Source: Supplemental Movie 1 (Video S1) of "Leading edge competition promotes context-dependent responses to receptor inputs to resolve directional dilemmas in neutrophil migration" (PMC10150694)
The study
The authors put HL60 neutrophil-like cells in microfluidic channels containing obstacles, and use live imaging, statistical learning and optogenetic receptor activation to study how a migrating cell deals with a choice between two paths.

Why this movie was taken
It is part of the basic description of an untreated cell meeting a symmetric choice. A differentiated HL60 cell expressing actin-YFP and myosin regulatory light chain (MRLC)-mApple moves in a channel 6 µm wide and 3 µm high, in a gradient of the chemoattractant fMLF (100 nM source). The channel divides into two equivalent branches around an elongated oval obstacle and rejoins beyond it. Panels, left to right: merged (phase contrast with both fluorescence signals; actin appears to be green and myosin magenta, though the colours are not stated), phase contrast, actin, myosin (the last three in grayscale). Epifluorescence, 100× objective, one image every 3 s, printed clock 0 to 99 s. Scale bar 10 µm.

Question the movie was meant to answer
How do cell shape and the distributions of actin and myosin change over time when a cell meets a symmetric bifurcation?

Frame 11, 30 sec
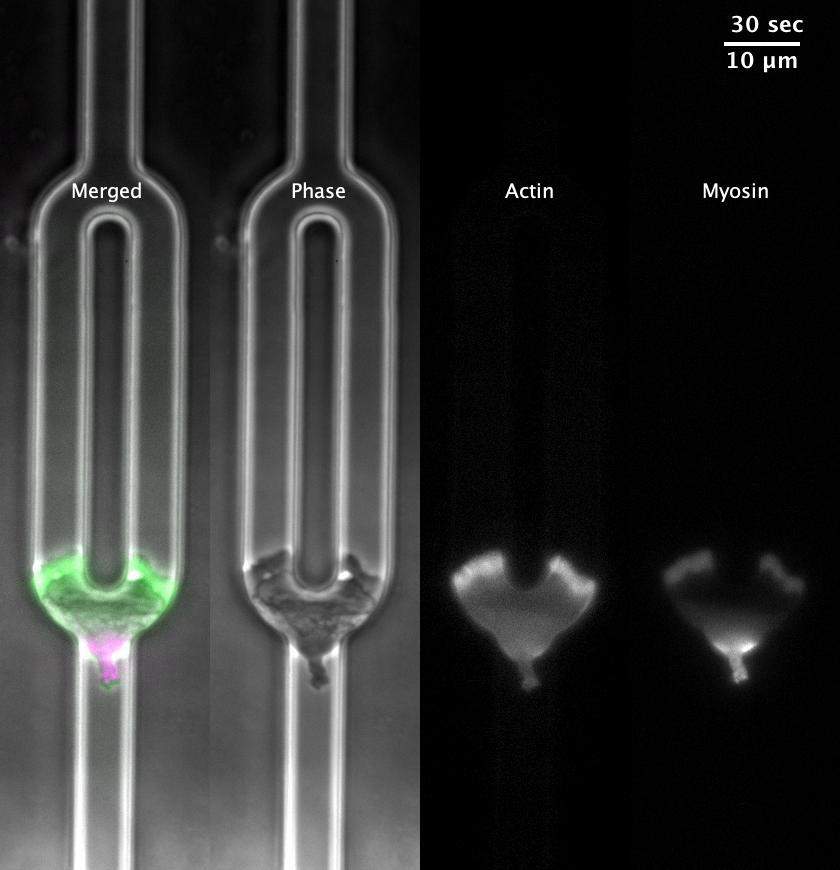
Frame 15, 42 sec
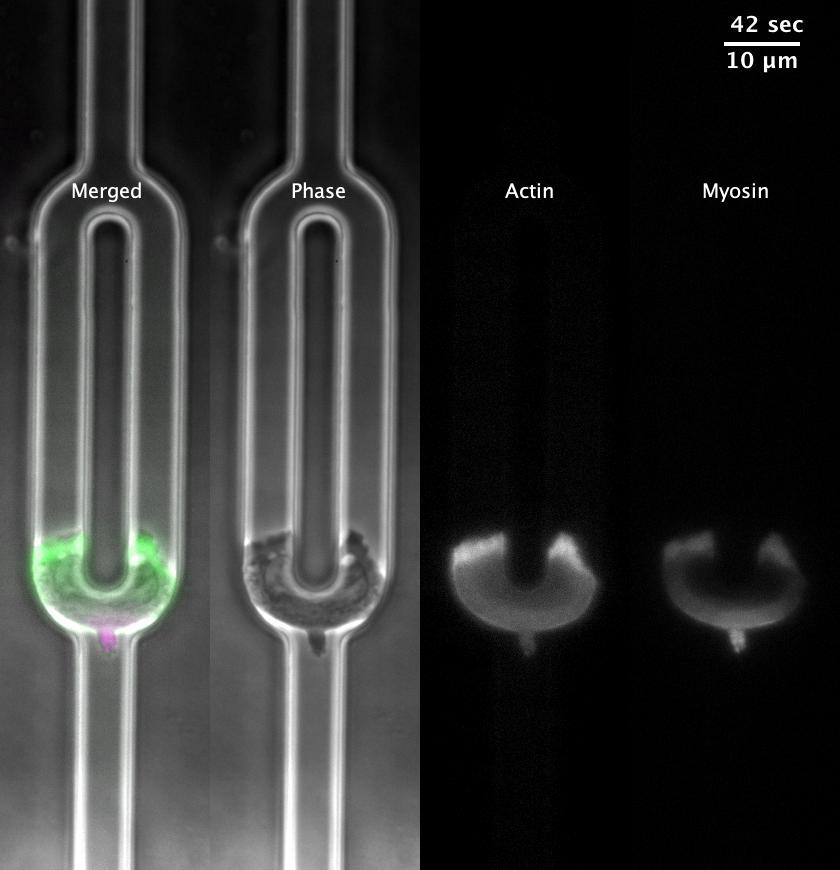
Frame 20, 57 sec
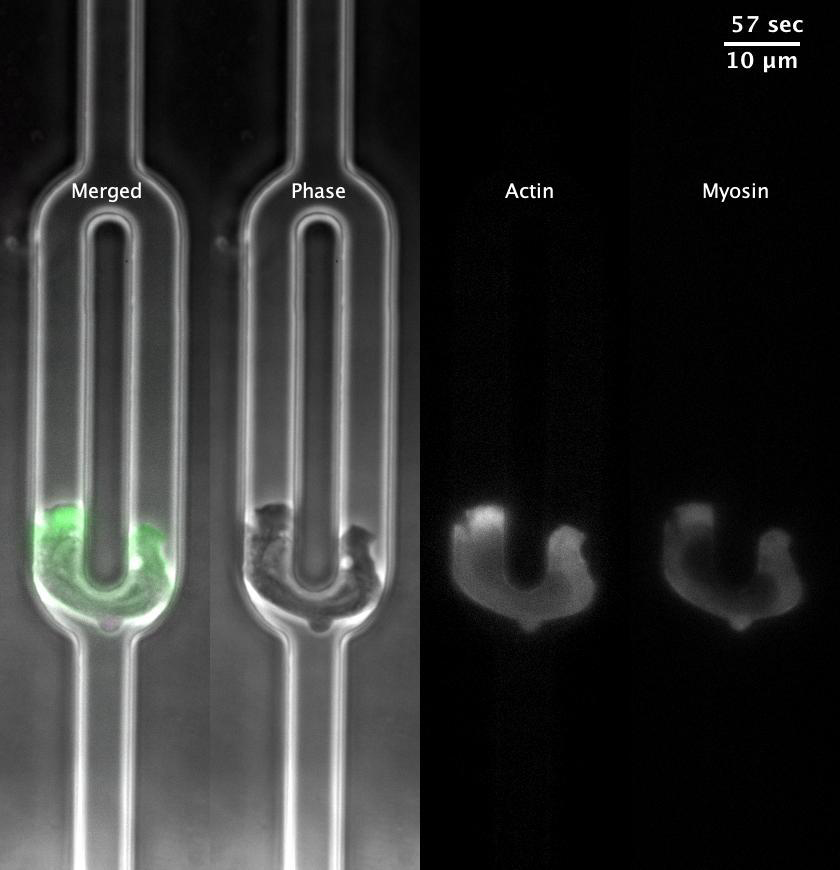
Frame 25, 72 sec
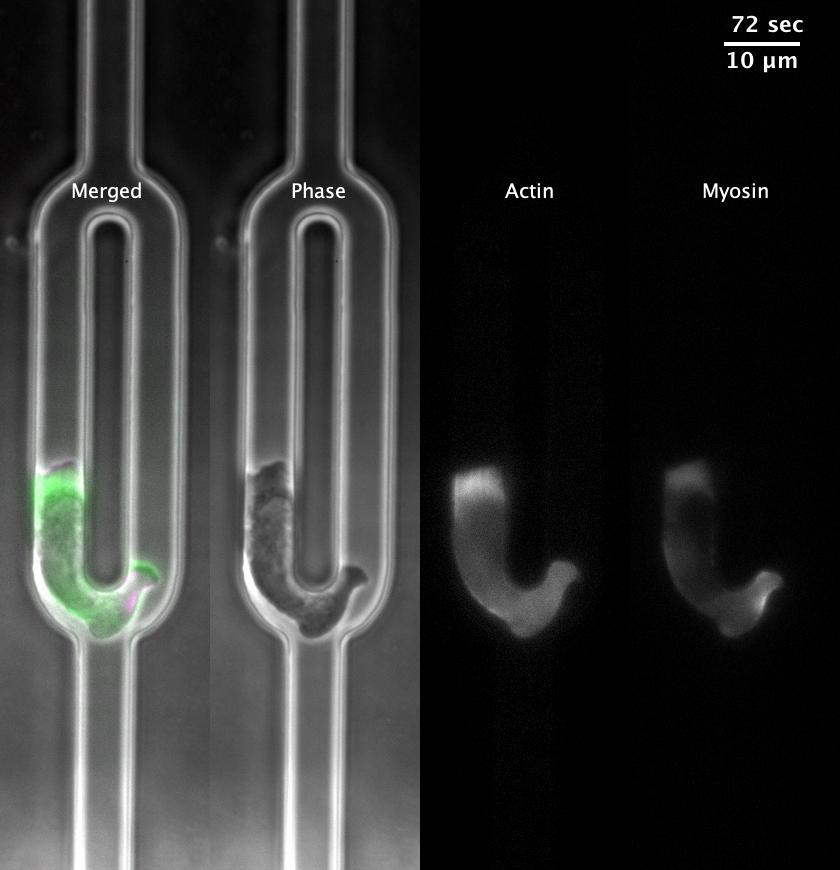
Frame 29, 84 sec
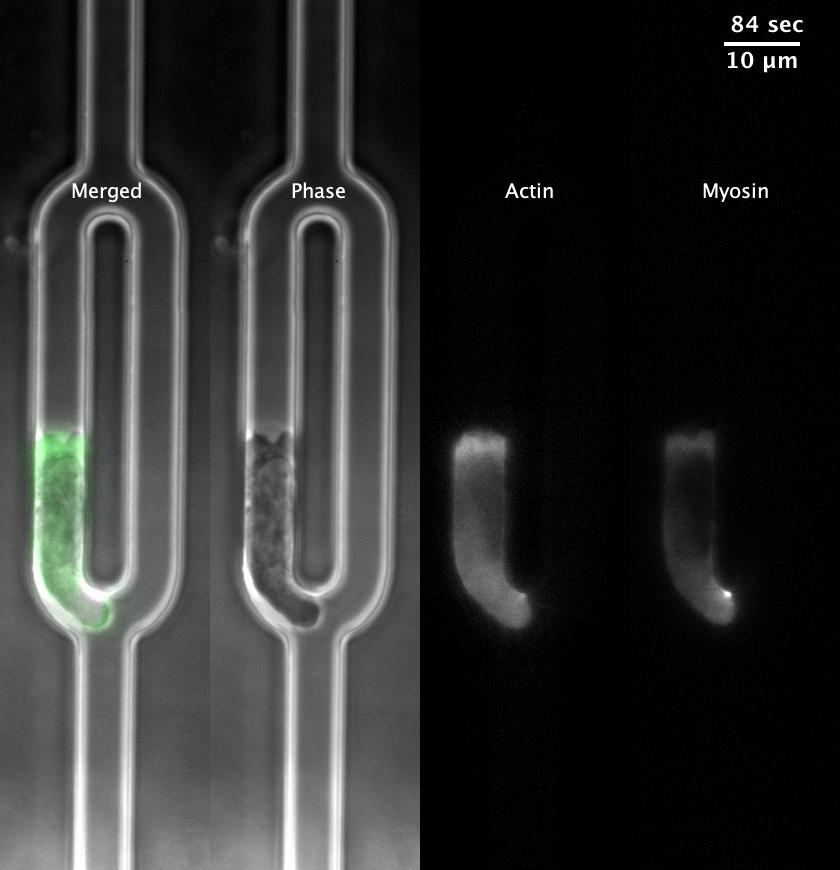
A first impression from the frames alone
Front failure precedes selective myosin build-up on the losing arm. Seen: the losing actin band becomes diffuse by about 51-57 s and the tip stops advancing, while MRLC is similar on both outer flanks. A selective MRLC strip appears on the losing shoulder only at about 66-69 s, and retraction accelerates after it. Inference: loss of front activity may permit myosin recruitment, with myosin driving withdrawal rather than causing the stall. MRLC abundance does not report contractility, so earlier activation could be hidden.

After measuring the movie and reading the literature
Losing arm stalls before myosin builds up
In the one filmed cell with labelled myosin, the losing arm's actin-rich tip dims and stops about 12-15 seconds before a selective bright myosin band appears on that arm's outer edge; the source paper already says that myosin arrives there after the decision.

This rests on one cell: no other movie here labels myosin, and neither myosin activity nor an inhibitor was applied before the stall. Cause is therefore untested; what follows is order.

The cell sends an actin-rich front into each branch, and both advance at similar speed to about 42 s. At 39 s the eventual loser even has the brighter actin tip. Its tip stops at 48-51 s, creeps back until 63 s, then retracts at up to 0.7-0.8 µm/s. Its actin is 2.1 SD below baseline at 48 s and more than 4 SD below at 54 s, so fading and stalling overlap. Actin failing before the stall is not shown.

Myosin light chain on the outer cortex is nearly equal in the two arms at 51-57 s (loser/winner 0.96-0.98). It then rises to 1.38 at 66 s, 1.97 at 69 s and 2.29 at 72 s. A sustained rise begins at 63 s in 6 of 11 analysis settings and at 66 s in 5. The stall thus leads visible cortical myosin by 12-18 s, as the first reader saw.

Four results limit the inference. Relative to actin, the cortical rise is clear only at 69 s, so some early brightening may be concentration as the arm narrows. The arm's interior holds slightly more myosin from 54-57 s. Before 30 s the winner's flank was brighter. And fast retraction grows with the strip rather than after it, while slow retraction precedes it. "Myosin drives the withdrawal" is correlational. "Myosin does not cause the stall" cannot follow from abundance: in endothelial cells Rho rises before retraction and light chain lags it.

Front weakening before reversal is also seen with Cdc42 in 2 of 2 cells unstimulated up to that point, S7 and S9. S4 agrees but was stimulated.

The source paper already reports the finding. Of this movie it says myosin accumulation at the losing front "follows after the decision has been made", shows the cell in Fig. 1C, plots losing-front slowing and Cdc42 decline, and draws myosin in the newly retracting arm. Its Fig. 2G cautions that across cells the myosin centroid leans to the losing side before retraction. A related HL60 study finds myosin redistributing after reorientation.

Left as new are the frame timings in one cell, and an untested idea: a myosin-independent stall followed by a myosin-dependent fast phase. The finding is real and already reported.

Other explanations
1. RhoA or myosin activity rises earlier than visible MRLC and helps cause the stall (about 30%). For: in endothelial cells Rho rises before retraction and MLC lags it (PMC11378911); interior bias from 54-57 s; Fig. 2G. Against: no selective cortical MRLC before 63 s in this cell, but activity was not imaged.

2. Brightening is largely passive concentration as the arm narrows and empties (about 25% as main cause up to 66 s, 10% for the whole strip). For: upper-percentile MRLC/actin is not raised until 69 s; total MRLC on that side falls. Against: MRLC/actin then reaches 1.28 times the winner's at 69 s, and the interior ratio rises 0.55 to 0.74 from 54 to 69 s.

3. Lost wall contact on the right arm starts the failure (about 20%, compatible with the main reading). For: notch from 36 s. Against: that arm still advanced and had the brighter actin tip at 39 s.

4. Imaging artefact (under 5%). Drift, actin saturation and bleaching do not give opposite changes in two arms.

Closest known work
Nearest: PMC10150694 (source, opened), same cell, same order stated. Left as new: only the frame-by-frame timing and the weak interior bias in one cell.

PMC8595366 (opened): HL60 in straight channels; myosin redistributes after reorientation and more slowly than Cdc42. Differs: optogenetic reversal, no competing arms.

PMC11378911 (opened): endothelial cells; MLC rises from retraction onset and lags Rho, which rises before onset. Differs: cell type and minute timescale.

PMC7265309 (opened): dendritic cells; Lfc and MLC accumulate at retracting protrusions. Differs: microtubule-driven, which the source does not find in HL60.

PMC10724141 (abstract only): Rac with protrusion, then Rho during retraction.

The source's reference 27, cited for the same sentence, was not found by search and not read.

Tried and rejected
Withdrawn from my first version: actin fading 6 s before the stall (45 s is only -1.1 SD of baseline), and strip onset firmly at 63 s (6 of 11 settings; 66 s in the other 5). Also narrowed: Cdc42 "3 of 3" is 2 of 2 unstimulated, plus one stimulated cell.

Rejected as causes: drift, actin saturation, bleaching; tip threshold; axis, panel offset, strip width. Thickness alone is rejected only from 69 s on. The myosin centroid is not used as evidence because the cell body moves at the same time. S7 frames 9-25 are before the split and were ignored.

